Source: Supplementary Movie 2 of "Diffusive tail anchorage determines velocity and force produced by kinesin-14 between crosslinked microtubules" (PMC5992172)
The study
The authors use purified Drosophila Ncd in cell-free assays, with fluorescence microscopy and optical tweezers, to test how the way the motor's tail is anchored affects the movement and force it produces. Ncd binds one microtubule with its motor domains and another with its tail domains, which can diffuse along the microtubule.

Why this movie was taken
It is the example movie for full-length, GFP-tagged Ncd (GFP-flNcd) between microtubules. Dimly labelled microtubules are fixed to the glass by antibodies; GFP-flNcd is added, then brightly labelled microtubules that are held only through the motor. They bind in ADP buffer, which is replaced with 1 mM ATP for motility. Added microtubules may lie along a fixed one (aligned) or across it (non-aligned). The colour key is not stated; red is probably microtubule label (the brightest being the added ones) and cyan probably GFP-flNcd on the fixed ones. Single field; printed clock 0 to 720 s, 145 frames, so about 5 s apart. Scale bar 25 µm.

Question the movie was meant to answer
How, if at all, do the added microtubules move relative to the fixed ones, and does this depend on how they are oriented?

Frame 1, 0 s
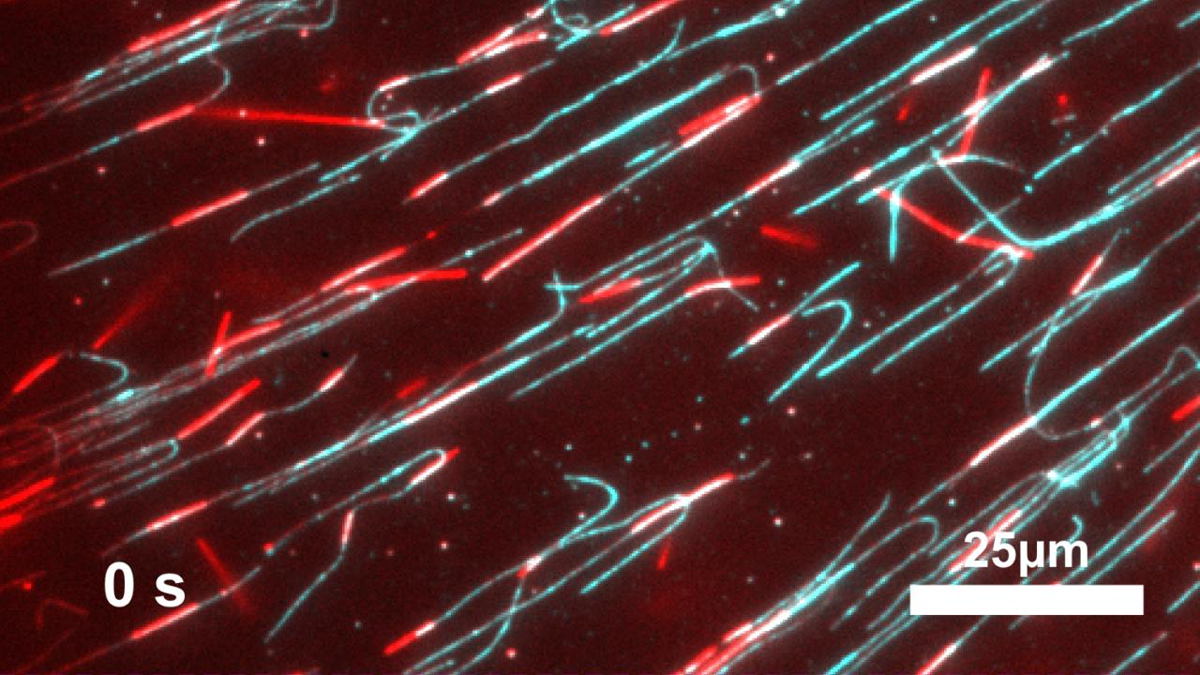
Ncd is a dimeric kinesin-14 that steps toward microtubule minus ends. Its motor domains grip one filament while its tails, which lack ATPase activity, bind another, so it can crosslink and slide microtubules, as it does in spindles. Because the tails can diffuse along their microtubule, a stepping motor may spend part of its stroke dragging its own anchor instead of moving cargo. The assay tests how much motion survives this slippage, with the added microtubules held only through Ncd.

At clock 0, GFP-flNcd (probably the signal running along the fixed filaments) decorates nearly the whole immobilized array. These filaments mostly share one axis, probably set by flow during loading, though some hook or loop. Many short, bright added microtubules lie along fixed ones, where long overlaps could engage many motors. Others cross at an angle, sharing only a small contact and so probably few motors. In the close-up, one microtubule fades out of focus toward one end, suggesting that it is tethered near the other and swings free in solution.

Crosslinking is therefore established, but a single frame cannot show sliding, or whether ATP has already arrived. Polarity is unmarked, so parallel and antiparallel pairs look the same; in earlier Ncd studies, antiparallel pairs slid while parallel ones tended to stay locked.

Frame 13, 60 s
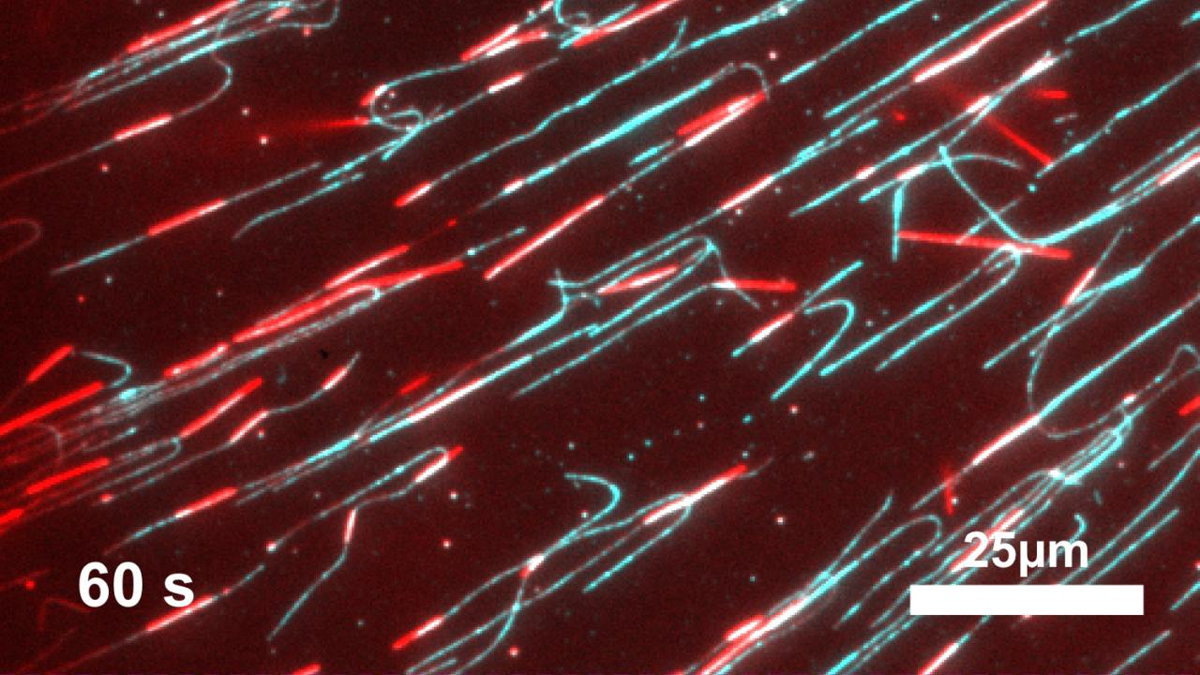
Ncd is now stepping with ATP: added microtubules slide steadily along fixed ones, in opposite directions on neighbouring tracks. One at the edge of the dense bundle covers about 6 µm in 60 s (about 100 nm/s), others only 2–4 µm (an isolated one keeps to about 45 nm/s), which argues against flow or diffusion. Several aligned filaments stay put, perhaps parallel pairs whose motors oppose one another, though polarity is unseen.

Crossing microtubules move too, and one is the fastest of all. A filament about 9 µm long travels 6–7 µm along its own axis across several tracks in 35 s (near 190 nm/s), so few motors suffice; by 45 s it has swung into line with a fixed filament. Two others advance about 4 µm. Motion along the added filament's own axis suggests that motor domains walk on it while tails hold the fixed one. The longest starts bowed and straightens, probably because a second contact resisted the push and then released.

Orientation changes elsewhere as well: one crossing microtubule swivels onto the bundle by 20 s, and the apparently tethered one seems to land and rotate nearly parallel by 60 s. Thermal pivoting captured by additional Ncd crosslinks could explain all three. Some weakly held filaments vanish, probably by detaching.

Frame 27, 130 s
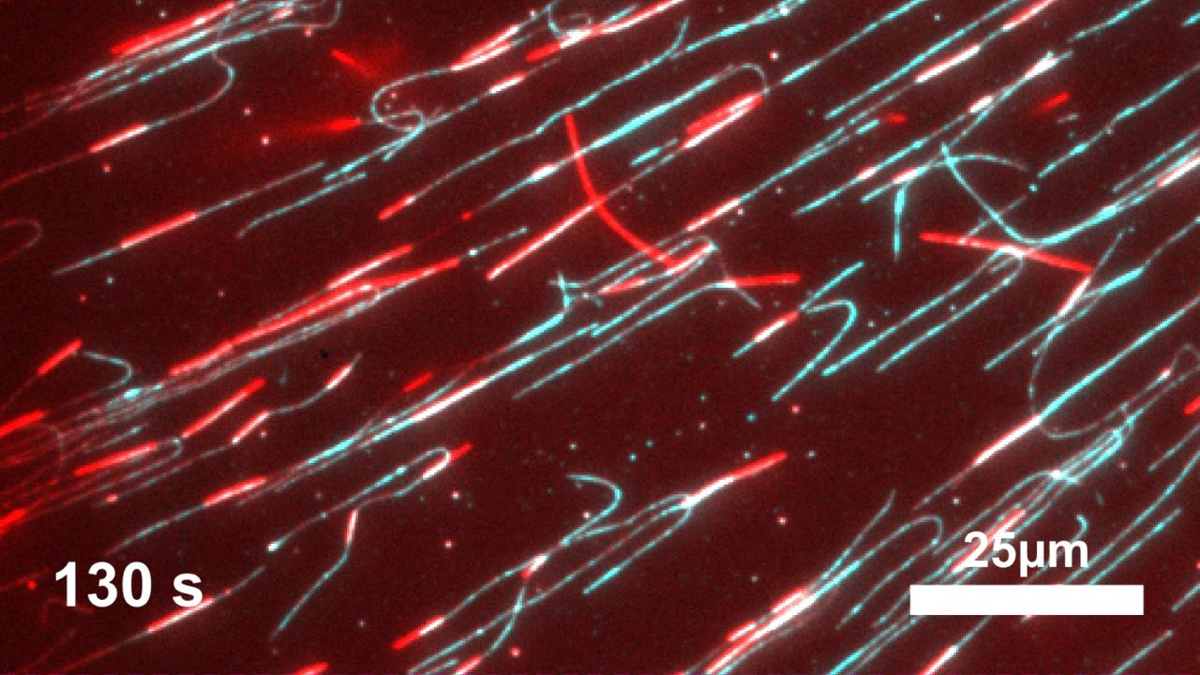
Ncd keeps sliding aligned microtubules at speeds that vary between filaments. On neighbouring tracks in the dense bundle, two move about 6 µm in opposite directions in 70 s, several others cover 2–4 µm, and some remain fixed. The filament that crossed tracks at about 190 nm/s before swinging into line now creeps along its new track at only about 55 nm/s (100–130 s). The same filament is thus over three times slower once aligned, as expected if tails slip along a shared axis, though it has also changed partner.

The clearest new event is a capture: a long microtubule drifts in out of focus, comes into focus across several fixed filaments by 105 s, then shifts a few micrometres along its own axis and bows strongly by 130 s. Microtubules are too stiff for thermal motion to bend them easily this much, so Ncd is probably driving or holding it differently at separate contacts, though settling may add to the shift.

The long crossing microtubule seen earlier advances another 2–3 µm, more slowly than before. A shorter one barely advances while its free end swings, suggesting a hinge-like attachment through few Ncd crosslinks. Crossing therefore permits lengthwise movement but does not guarantee it.

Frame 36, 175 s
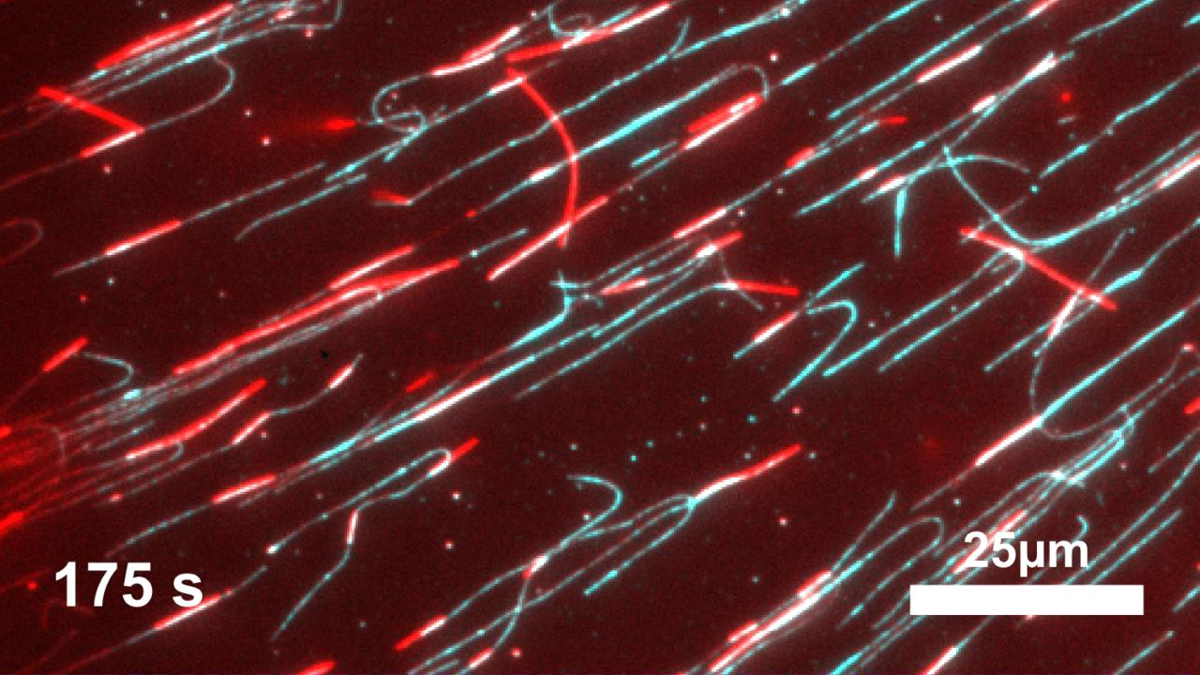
Ncd drives crossing microtubules lengthwise, and the fastest clear movement is now in crossing pairs. The long bowed filament's leading tip advances fairly steadily, about 8 µm in 45 s (near 180 nm/s), while aligned ones nearby mostly cover 1–3 µm or stay put. This continued motion in focus makes settling an unlikely cause. Its trailing end leaves the bundle it lay across and sweeps aside, and its bend reverses, probably as old crosslinks release and stress is redistributed over new ones.

A second microtubule is captured from solution: one end lands by 150 s, the whole filament by 160 s. It then runs lengthwise and pivots until only its rear end lies on the aligned pair. The other long crossing filament also advances about 4 µm while turning, but the short one barely moves.

A plausible reason is geometry: tails can slip along their filament's axis, which wastes stepping in aligned pairs, but slip much less across it, so crossing pairs are moved more efficiently.

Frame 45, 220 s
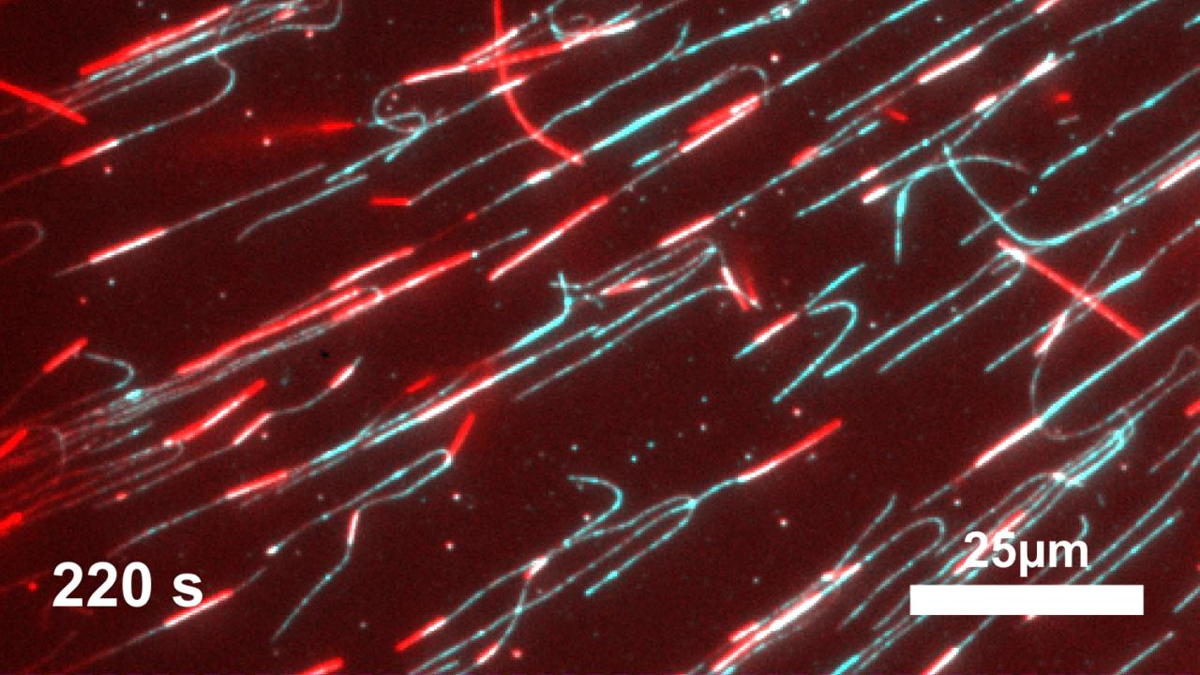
Ncd keeps driving crossing microtubules lengthwise, and the long one now shows stored bending energy being released. Its rear slips sideways by about 5 µm within 10 s, much faster than its forward travel, and the bow straightens; probably a few Ncd crosslinks let go and the filament sprang back. It keeps advancing, its rear withdrawing about 6 µm in 30 s (near 200 nm/s), and bows the opposite way as the remaining contacts hold it differently. The other two long crossing filaments travel about 6 and 4 µm in 45 s.

Aligned pairs are not uniformly slow: one filament runs about 5 µm off the end of its track (near 120 nm/s) without obvious slowing as its overlap shrinks, while many others barely move. This tempers the crossing advantage.

Where added microtubules overhang a fixed filament's end, a few remaining crosslinks probably act as hinges. One swings upward; another pivots onto a hooked filament by 210 s, moving onto a new track.

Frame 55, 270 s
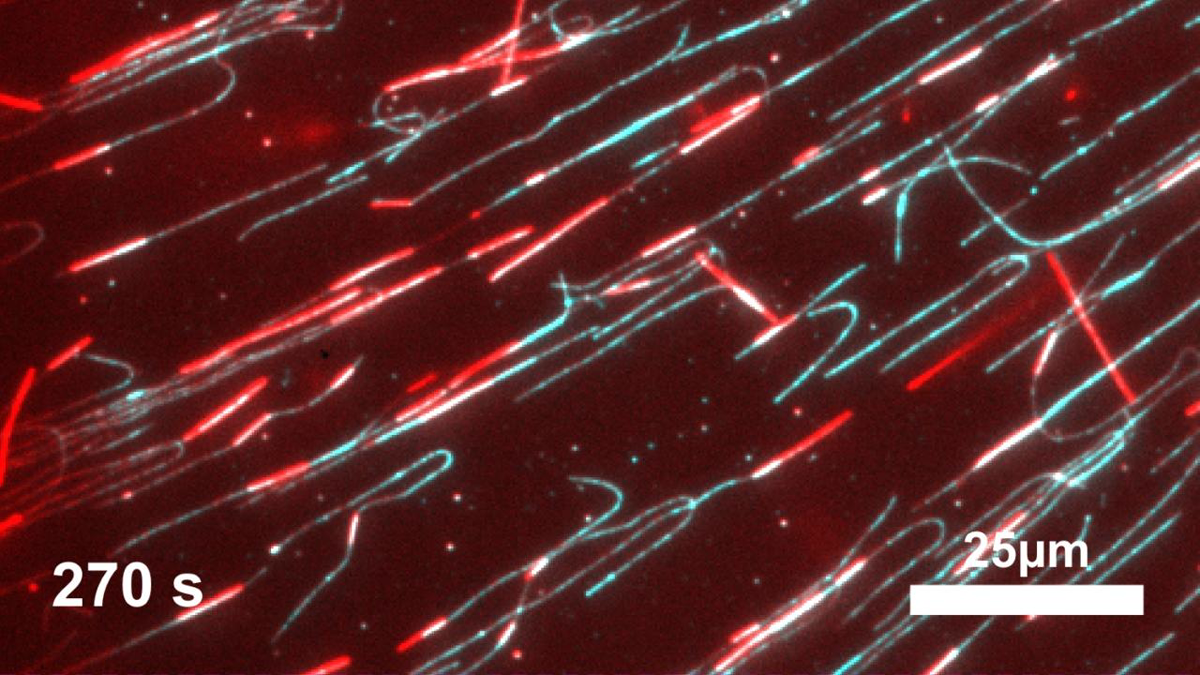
Ncd moves one aligned microtubule about as fast as crossing ones while stalling another. Two bright filaments that overlapped on one track in the dense bundle separate: one advances about 4.5 µm in the last 25 s (near 185 nm/s), while the other stays put. Tail slip therefore does not always slow aligned pairs. A mobile and a locked filament on one apparent track fit opposite polarities, though a second fixed filament could be unresolved. By contrast, the filament that overran its track's end stops abruptly near 235 s, with roughly 2 µm of overlap left.

Crossing filaments repeat the bend-and-release behaviour. The long one straightens by 230 s, then withdraws its rear about 7 µm in 30 s while pivoting. Another advances its front about 7 µm, bowing until 260 s and springing straight by 265 s as its rear shifts, probably when resisting crosslinks let go.

Pivoting filaments are captured into alignment. The one hinged at a hook swings onto the neighbouring bundle, leaves the hook by 235 s and lies in line with the bundle by 240 s. The short swinging filament and the one that pivoted beside it overlap along one oblique fixed filament from 225 s, then slide apart, their joint length growing from about 8 to 11 µm. A loosely held microtubule about 20 µm long reaches into focus at 245 s.

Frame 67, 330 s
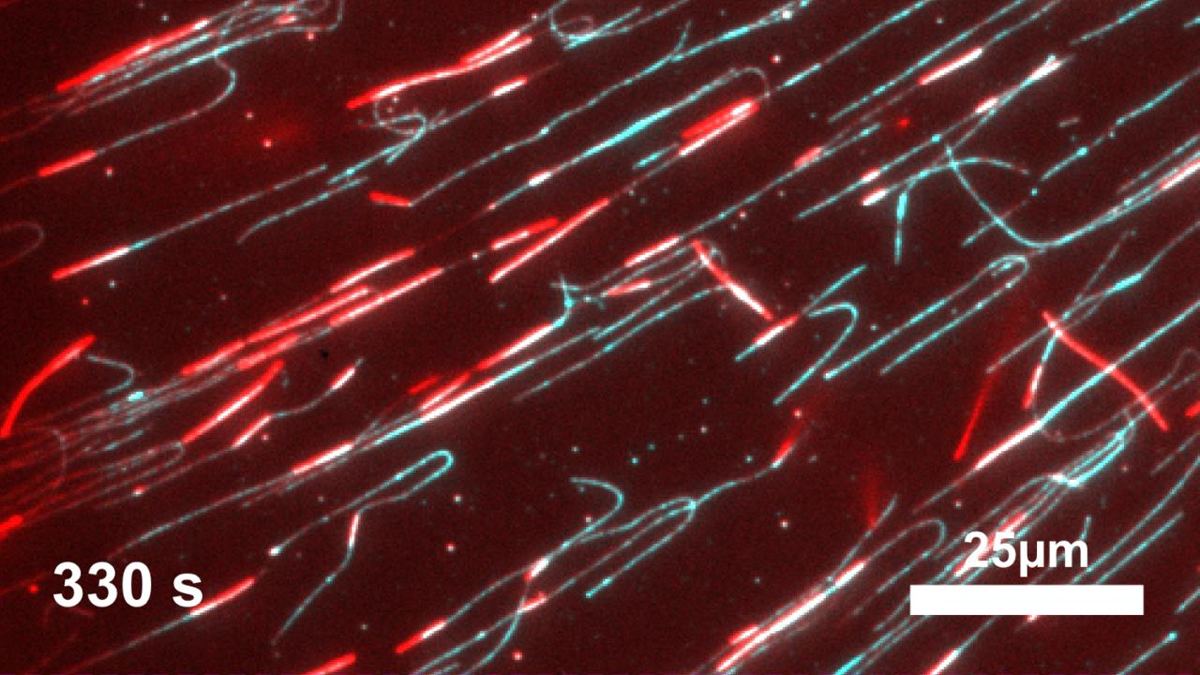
Ncd is still moving the long crossing microtubule on the right, but a strained state now persists instead of releasing. The filament pivots by 280 s, its rear swinging about 4 µm, then takes on a shallow S-bend by 290 s that lasts to 330 s. Both ends advance together by about 2 µm in those 40 s (near 50 nm/s, well below the earlier 200), so the bend is not growing. Probably Ncd at several contacts pulls at matched speeds, with some crosslinks resisting.

Other pairs show the same spread. The long crossing filament near the top withdraws its rear about 6 µm in 30 s (near 200 nm/s) and leaves the field. An aligned one on the hooked track nearby covers about 4.5 µm (75 nm/s), the pair on the oblique track slides apart by under 1 µm, and many stay put.

Aligned filaments falter where they overrun their track. The one that had separated at about 185 nm/s slows to about 40 as its front passes the track's end. The stalled overhanging one creeps off from about 315 s and tilts out of focus by 330 s, probably hinged on few crosslinks. The loosely held 20 µm filament touches the hooked end of a fixed filament near 310 s, then tilts away again: contact without firm capture.

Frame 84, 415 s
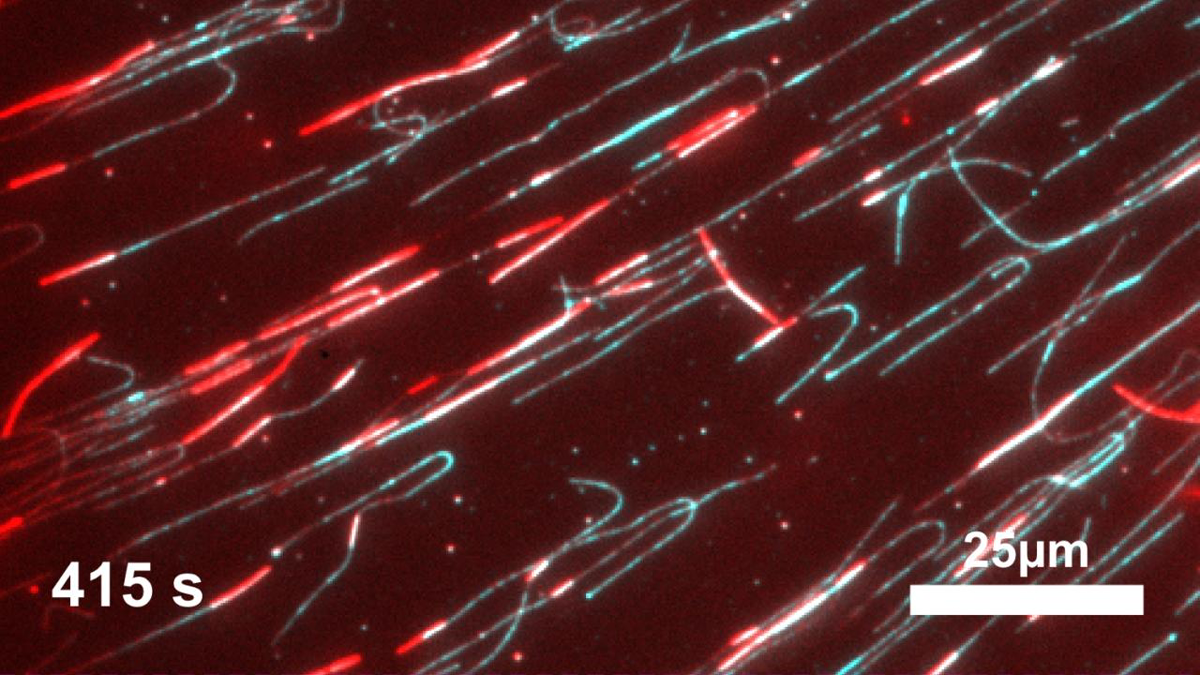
Ncd resumes driving the long crossing microtubule after its stalled, strained phase. The S-bend relaxes by about 360 s, probably as resisting crosslinks let go, and the rear speeds from about 90 to 130–150 nm/s, travelling some 11 µm in all. Its rear leaves the long fixed filament near 400 s, while its front curves toward the bundle axis; motors at the remaining contacts are probably steering it. The two filaments on the oblique track slide apart another micrometre or so; their joint outline looks bowed because it follows the curved fixed filament beneath.

A short microtubule sliding along a curved track runs straight on instead of following the bend and crosses the neighbouring filament by 385 s. At 400 s a bright stretch of about the same length appears in line on that filament and stays, so it has most likely swivelled into alignment and locked there.

Aligned filaments still range from nearly immobile to about 7 µm (85 nm/s). On the hooked track near the top, one covers about 6 µm as its front runs straight off the bend. Another, steady at about 45 nm/s until its front passed its track's end near 330 s, has slowed to about 13 nm/s although several micrometres still overlap.

Weak attachments fail: the filament hinged at a track's end swings, tilts out of focus and disappears by 415 s.

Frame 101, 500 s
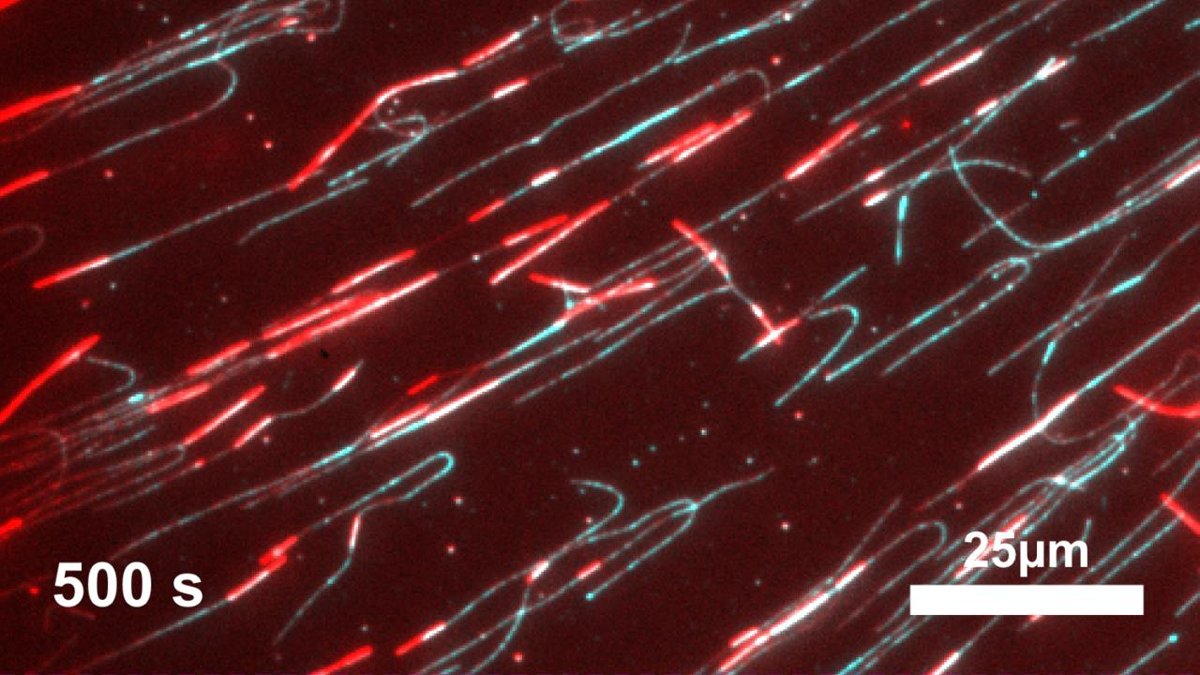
Ncd shows again that orientation alone does not decide sliding. A short added microtubule pulls free of the overlap with a longer one on the same apparent track, emerges by 470 s and runs on (about 150 nm/s), while the longer one stays put. This fits opposite polarities, antiparallel sliding and parallel locking, though an unresolved second fixed filament could also explain it. Another filament slides about 9 µm along the upper-left bundle (about 105 nm/s). On the oblique track the two added filaments part completely from about 430 s, exposing some 4 µm of fixed filament between them.

Crossing microtubules diverge too: one slides off its aligned track and out across a small knot of fixed filaments (about 160 nm/s at the end), while the visible end of the long one at right stalls. A second crossing filament enters below it at about 490 s.

Few-crosslink contacts let filaments change partner. One slides off a short track, bridges to the left bundle, and by 445 s has swivelled into line with it, then slides along. The overhanging filament on the hooked track swings slowly, its tip reaching a neighbour's end by 500 s, where Ncd could capture it.

